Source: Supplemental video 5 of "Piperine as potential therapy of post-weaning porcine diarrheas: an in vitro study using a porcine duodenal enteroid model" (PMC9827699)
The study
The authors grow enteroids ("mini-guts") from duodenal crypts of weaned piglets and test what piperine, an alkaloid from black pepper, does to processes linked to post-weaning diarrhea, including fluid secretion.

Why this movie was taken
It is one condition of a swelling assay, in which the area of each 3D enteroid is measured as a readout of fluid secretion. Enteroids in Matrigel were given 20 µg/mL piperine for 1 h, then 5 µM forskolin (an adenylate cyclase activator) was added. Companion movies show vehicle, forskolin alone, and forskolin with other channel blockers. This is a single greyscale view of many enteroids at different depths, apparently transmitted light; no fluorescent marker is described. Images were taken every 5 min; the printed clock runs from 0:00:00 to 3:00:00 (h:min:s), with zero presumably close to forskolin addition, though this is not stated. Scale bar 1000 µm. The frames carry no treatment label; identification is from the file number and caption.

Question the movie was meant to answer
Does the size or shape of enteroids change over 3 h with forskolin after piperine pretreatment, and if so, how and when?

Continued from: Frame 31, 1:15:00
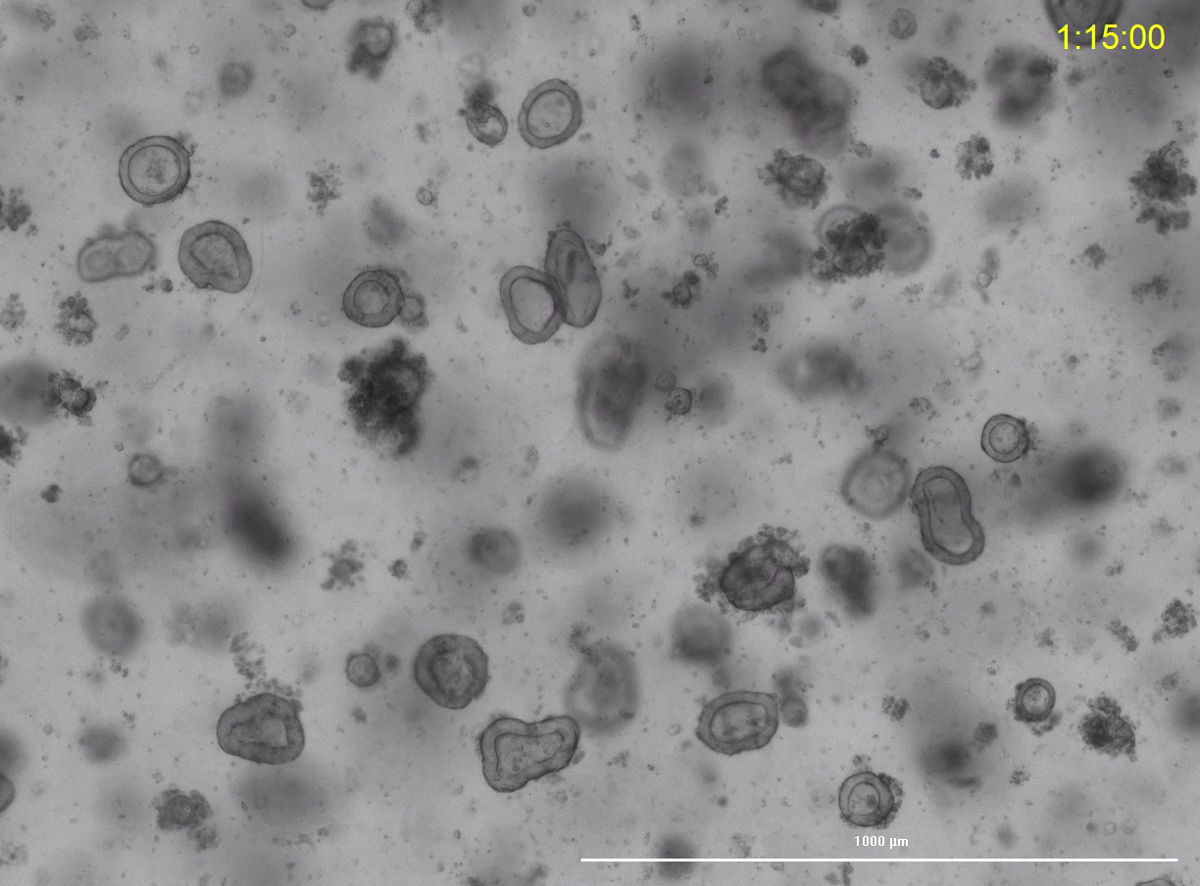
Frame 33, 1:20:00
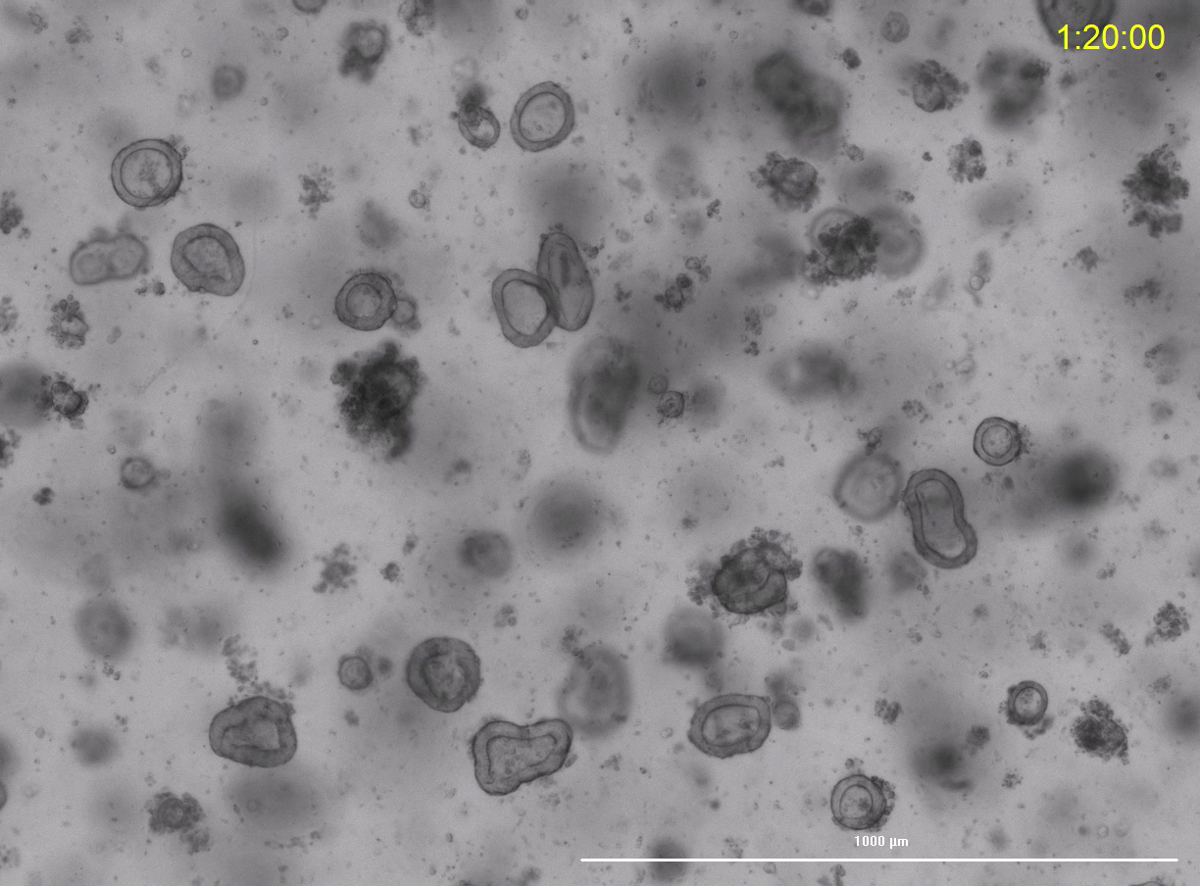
The enteroids keep gaining fluid slowly: outlined area rises by a further 0.8% or so on average, in most of the sharp enteroids, a change hidden to the eye by a shared drift of about 14 µm. The bilobed enteroid beside the blurred one keeps its waist, the saddle-shaped one its inward bend and the poorly filled round one its irregular lumen.

The enteroid with shed cells inside behaves differently. Its outline has stopped growing, and a dark body now bulges from its lining toward the luminal debris. This is probably a cell or small group being extruded, the normal way gut epithelium discards dying cells, although a fold coming into focus could look similar.

The epithelium elsewhere is not stretched to its limit. Walls in the saddle-shaped enteroid remain roughly 25 µm thick, consistent with tall columnar cells that could still flatten. Weak secretory drive, perhaps from piperine, is therefore a more likely restraint than exhausted stretch, though Matrigel resistance could contribute.

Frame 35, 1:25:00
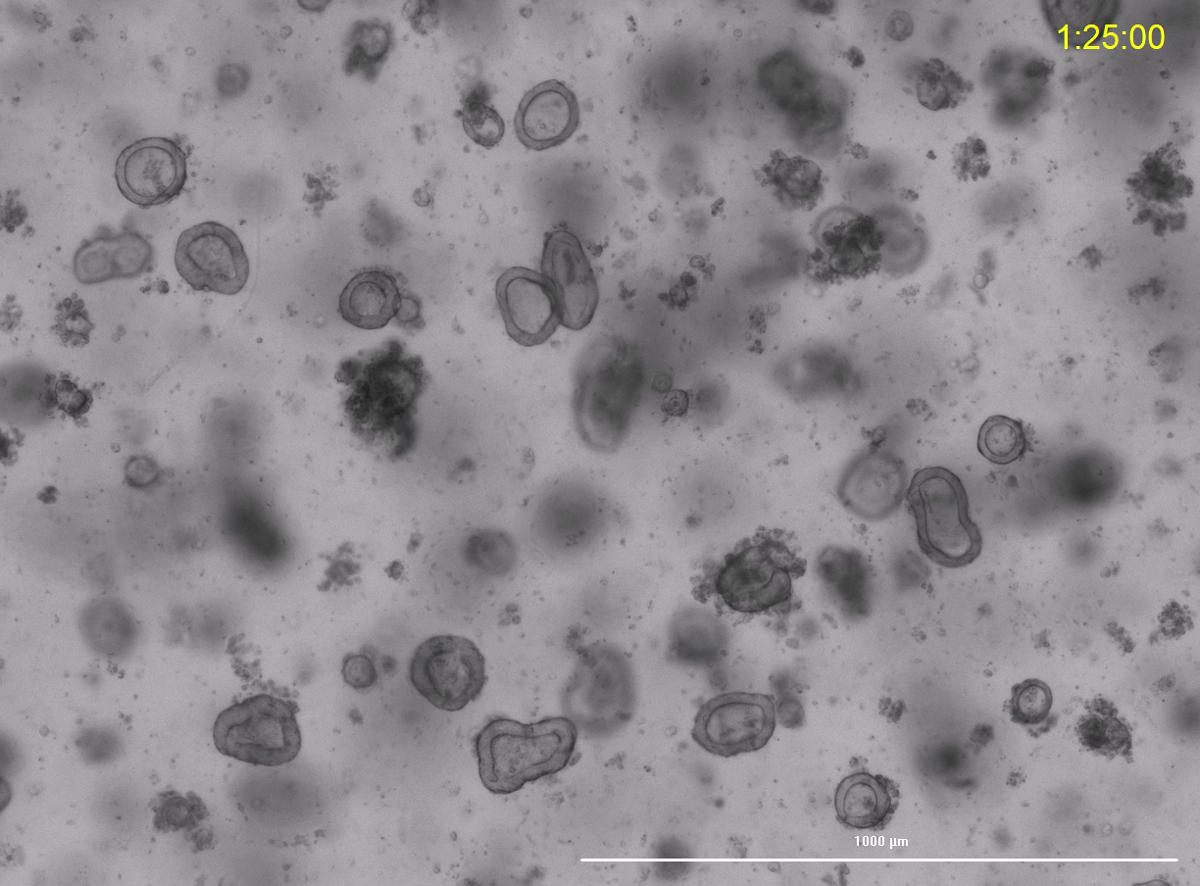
The enteroids continue to accumulate fluid in small steps. Outlined area rises by about 0.7% on average over these five minutes and by about 2.3% since 1:10, so inflow still exceeds loss, but at roughly half the pace of the fastest phase before 0:55. The bilobed enteroid beside the blurred one keeps its waist and joined lumen, the saddle-shaped one its inward bend, and the poorly filled round one its thick wall. The shift of about 7 µm shared with the ragged clumps is drift.

In the enteroid with shed cells, the dark body on the lining is plainer and now spans the space between wall and luminal debris, which supports extrusion over a passing focus change. Its lumen stays open and its wall closes around the site, so the epithelium remains broadly sealed while losing cells. The slowing elsewhere could reflect a weakening secretory drive, for example limited K+ exit under piperine, or rising elastic resistance; neither is measured here.

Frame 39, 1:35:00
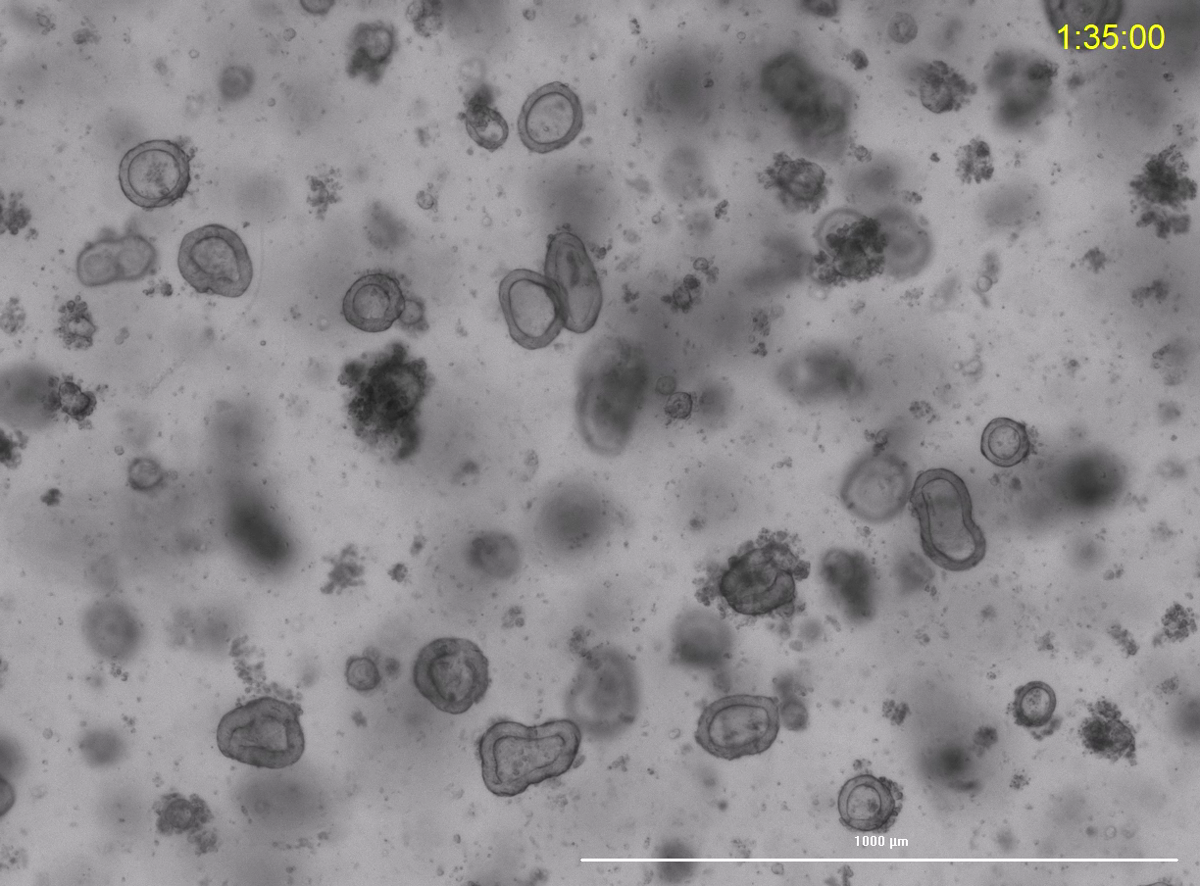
The enteroids keep filling: outlined area rises by about 1.5% on average over ten minutes, in every sharp enteroid measured except the one already open with shed cells, which barely changes. The bilobed enteroid beside the blurred one has lengthened to about 183 µm yet keeps its waist, and the saddle-shaped one keeps a shallow inward bend. All shift together with the ragged clumps by about 7 µm, which is drift.

The dark body on the lining of the enteroid with shed cells persists. In the poorly filled round enteroid, a small dark body has also become visible against its lining, probably another dying or shed cell. Stable lumens around both argue against rupture or major loss of the epithelial seal.

Slow widening without collapse fits weak but continuing chloride secretion, perhaps because piperine limits K+ exit. A gradual build-up of elastic resistance could produce the same curve.

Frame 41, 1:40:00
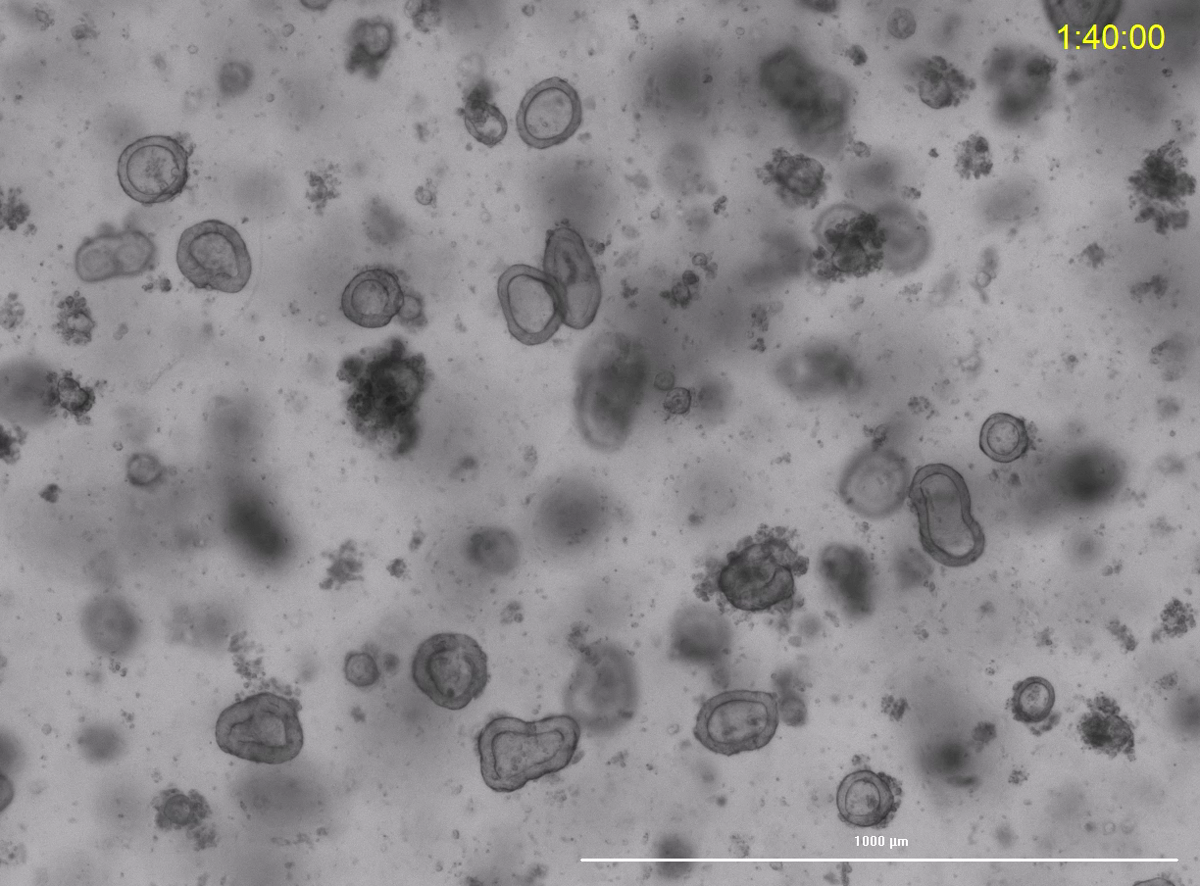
The enteroid with shed cells appears to complete a shedding event: the dark body that had bridged lining and debris for some fifteen minutes has cleared, and a small round body about 10 µm across now sits against the luminal face of the wall. It is probably an extruded cell or a vesicle from one. The wall behind it looks continuous and the lumen does not collapse, so the gap, if any, has closed.

The other enteroids add about 0.5% in outlined area, or some 4% since 1:10. The small round one near the bilobed enteroid is now about 85 µm across with a lumen of about 47 µm, and the oval one lower in the field keeps dark material, probably shed cells, inside its lumen. Filling continues in enteroids with different starting volumes, so slowness seems to be shared. Reduced K+ exit under piperine is a reasonable guess; a waning cAMP response or Matrigel resistance could also act on all of them.

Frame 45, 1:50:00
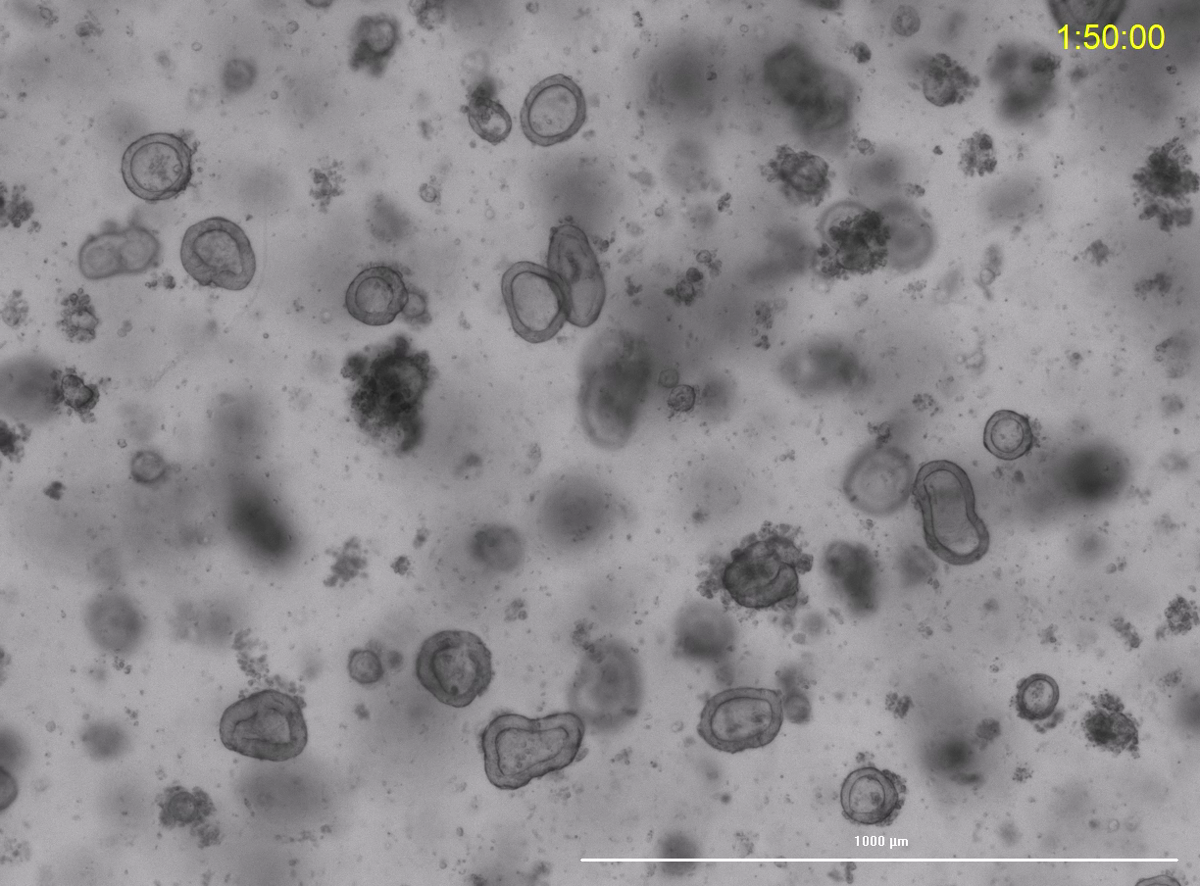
The enteroids still gain a little fluid, about 1.1% in outlined area over ten minutes, so secretion slightly outpaces loss. The bilobed enteroid beside the blurred one lengthens by a few micrometres and keeps its waist, the saddle-shaped one keeps a shallow inward bend, and the shift of about 8 µm is shared with the ragged clumps.

The poorly filled enteroids low in the field are a useful gauge. Their lumens stay irregular or angular inside thick walls, and the round one keeps a small dark body, probably a dying or shed cell, against the same part of its lining. Such a lumen can gain volume by rounding out before its epithelium must stretch much, so its persistent angles point more to weak net secretion than to a fully stretched wall. Matrigel could still resist some rounding. Limited K+ exit under piperine would fit, but so would low CFTR activity or a fading cAMP signal.

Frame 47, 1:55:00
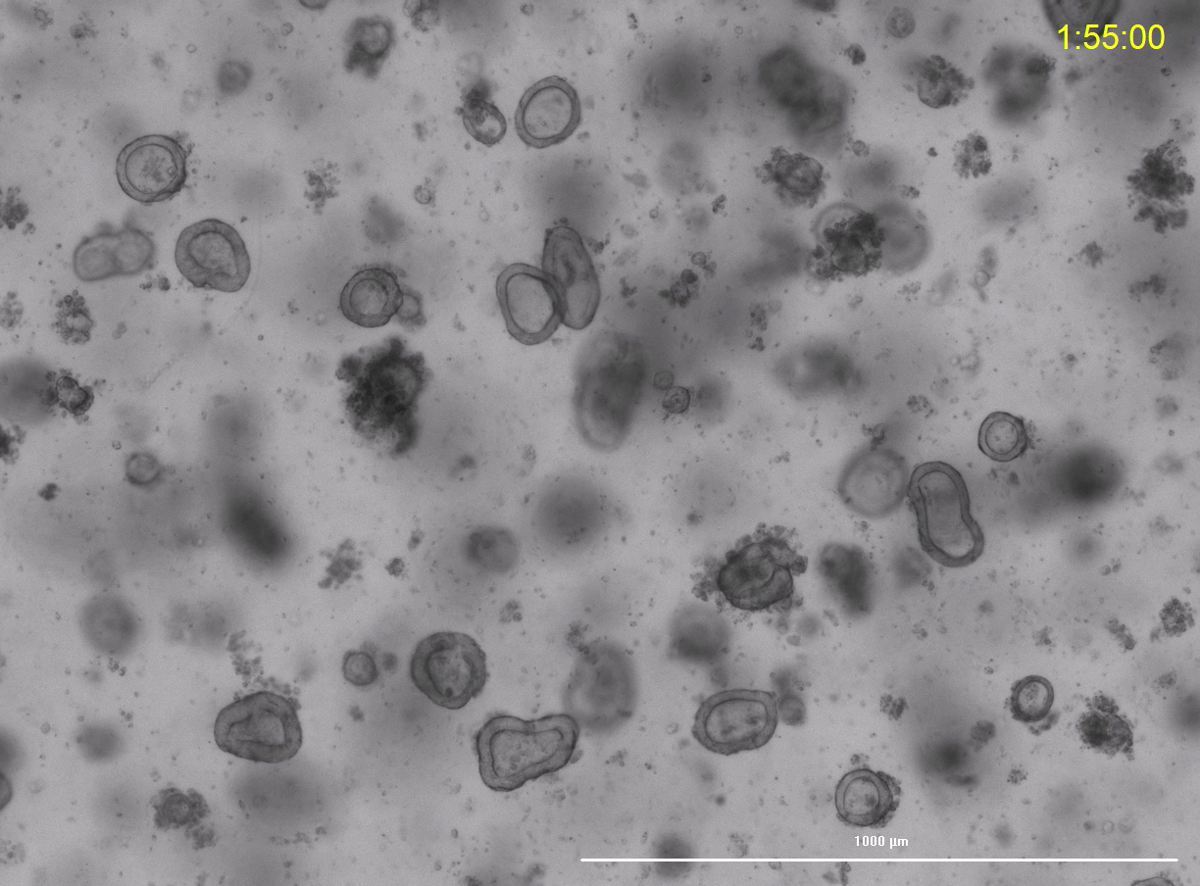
The enteroids continue to fill at a barely perceptible rate, about 0.5% in outlined area over these five minutes, with none visibly shrinking. The round, poorly filled enteroid keeps its angular lumen, with the probable shed cell at the same spot on its lining. The saddle-shaped one keeps its shallow inward bend and the bilobed one its waist. All move with the ragged clumps by about 10 µm, which is drift.

If fluid loss offsets part of the secretion, absorption may not be the main loss. In intestinal epithelium, cAMP normally inhibits the apical sodium–hydrogen exchanger NHE3, suppressing sodium and water uptake while it opens CFTR. With cAMP still raised, weak chloride secretion or passive leak would therefore explain slow filling better than strong absorption; a faded cAMP signal would reopen that option. Piperine limiting K+ exit remains a guess, since nothing here measures cAMP or channel activity.

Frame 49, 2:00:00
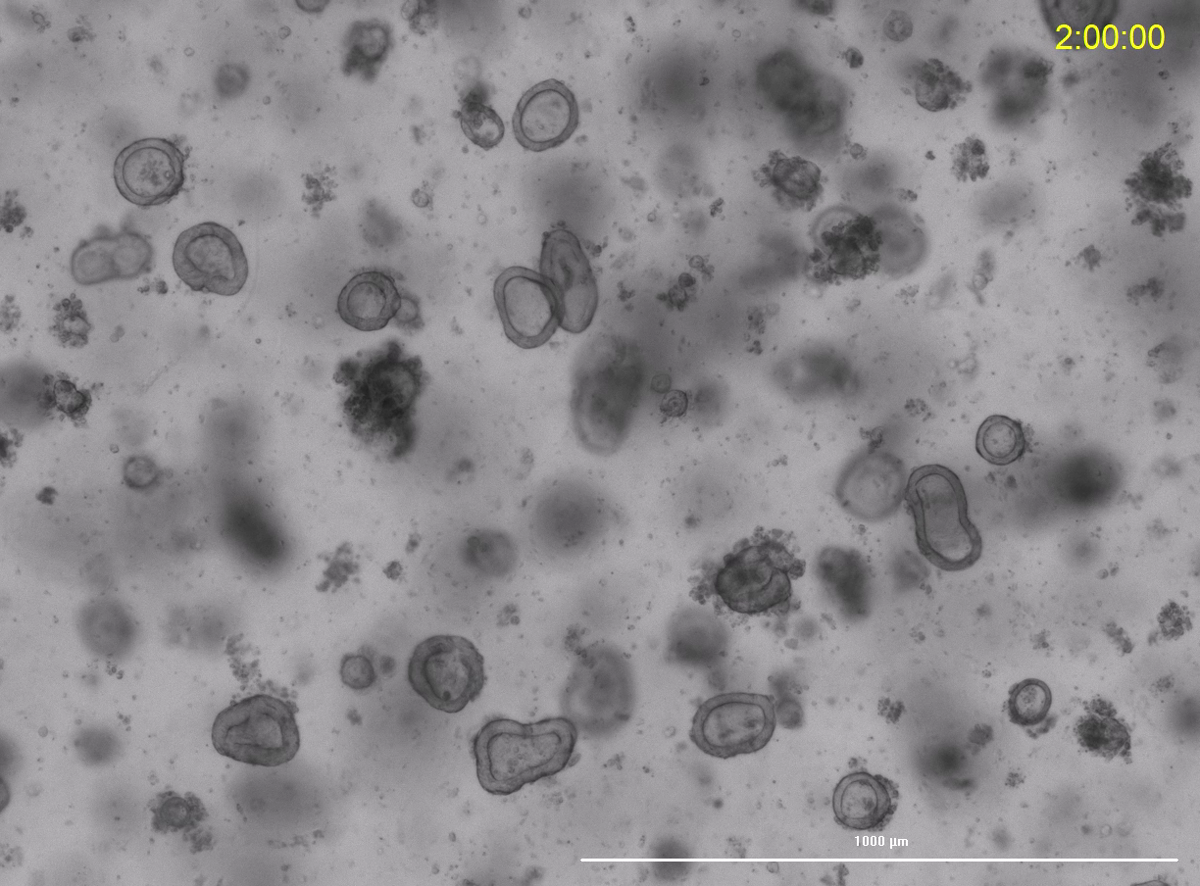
The enteroids are still gaining fluid two hours into the recording, about 0.7% in outlined area over these five minutes and nearly 7% since 1:10, although the pace is well below that of the first hour. The bilobed enteroid has reached about 189 µm in length and keeps its waist, its small round neighbour is about 85 µm across, and the oval one lower in the field keeps its probable shed cells within the lumen. All shift with the ragged clumps by about 7 µm, which is drift.

The bilobed enteroid still has spare capacity, because pushing its waist outward would add volume with little stretching of its epithelium. Its persistent waist therefore fits low luminal pressure, although Matrigel or the contractile cell cortex could also hold that shape. Weak chloride secretion, perhaps from piperine limiting K+ exit, remains a guess.

